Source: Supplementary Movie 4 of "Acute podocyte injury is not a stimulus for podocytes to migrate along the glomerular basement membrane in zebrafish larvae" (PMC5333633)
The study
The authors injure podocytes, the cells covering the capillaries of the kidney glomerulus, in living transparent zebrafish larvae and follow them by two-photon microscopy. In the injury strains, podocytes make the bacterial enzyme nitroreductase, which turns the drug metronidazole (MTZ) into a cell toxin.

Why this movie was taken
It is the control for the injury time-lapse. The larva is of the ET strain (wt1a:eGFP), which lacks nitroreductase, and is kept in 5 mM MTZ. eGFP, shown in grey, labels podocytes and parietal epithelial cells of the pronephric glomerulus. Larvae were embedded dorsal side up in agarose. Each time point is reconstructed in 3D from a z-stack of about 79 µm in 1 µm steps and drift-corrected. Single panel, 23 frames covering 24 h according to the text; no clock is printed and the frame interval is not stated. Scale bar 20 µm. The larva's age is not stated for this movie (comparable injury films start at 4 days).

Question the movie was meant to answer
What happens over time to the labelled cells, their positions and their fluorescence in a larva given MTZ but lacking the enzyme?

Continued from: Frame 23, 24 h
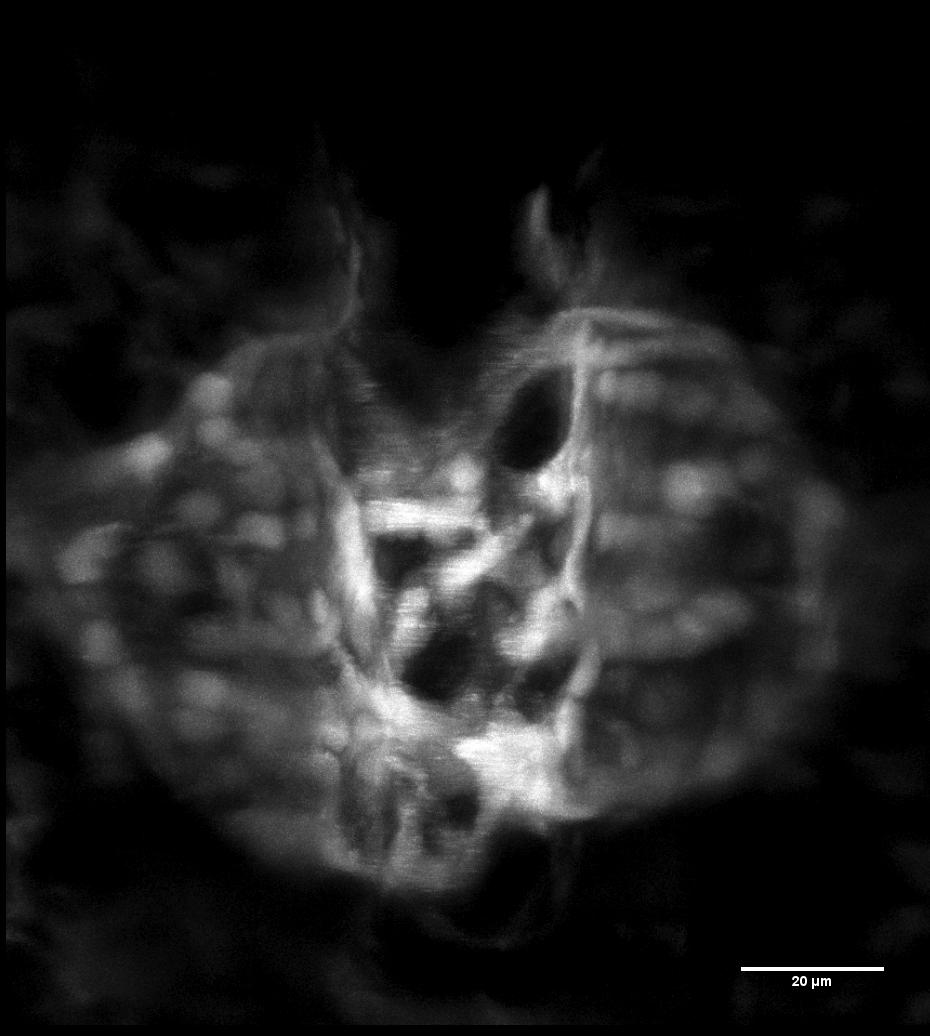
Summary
Podocytes wrap the capillary loops of the larval glomerulus, and parietal cells line the capsule around them. The wt1a promoter drives eGFP in both, so a cell that keeps its fluorescence and shape has probably kept its cytoplasm. Without nitroreductase, MTZ should remain a prodrug. At 0 h the podocytes formed a compact core around unlabelled gaps, probably capillaries or capsular spaces, between two dimmer lateral lobes that probably hold more podocytes. Core eGFP fell by over a third until about 3 h, then fluctuated without progressive loss, partly recovering by 9 h and again by 21 h. The main clusters, oblique strand and transverse band could be followed through most of the day, though their outlines changed. The gap beyond the band, open from the start, was crossed by labelled strands at 17 h. The upper cluster became a straight bar by 21 h. A few local changes reversed, but the core's overall pattern moved steadily away from its starting form. A slow drift in sampled depth could do this, as could growth or remodelling; the movie does not separate them. Podocytes still covered the tuft at 24 h.

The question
In this larva, most labelled cells keep their places and their eGFP over 24 h in MTZ without the enzyme. Comparing 0, 5, 12, 17 and 24 h shows the same overall architecture, with no clear rounding, blebbing or detachment. Core fluorescence ends about 30% below its start, all of that lost in the early fall by 3 h; in the paper's companion injury film, average signal over the glomerulus falls by nearly nine-tenths. The movie answers clearly that there is no gross podocyte loss. It answers only partly for finer changes, because sampled depth may shift, saturation hides detail at 0 h, and cytoplasmic eGFP cannot show foot processes or filtration. It is one animal, without an untreated larva for comparison.

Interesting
First, the labelled organ widens, from roughly 100 µm across at 0 h to 113 µm at 24 h, with both lateral edges moving outward. Larval growth could do this, but so could drift to a wider level. My confidence is moderate for the widening and low for growth; measuring whole-stack volume with and without MTZ would test it.

Second, the largest gap inside the tuft widens from about 7 to 12 µm between 0 and 24 h, mostly gradually. Early glare may make it look too small at first. It could be a dilating capillary or an expanding space beneath podocytes, or a different optical level. I am unsure; a red endothelial reporter or circulating dextran would identify it.

Third, fine line-to-line jitter persists in the tuft and is weak in the flanks, suggesting pulsation and thus perfusion throughout. I am moderately confident that it is biological. Fast line scans alongside heartbeat recordings, or briefly stopping the heart, would test this.

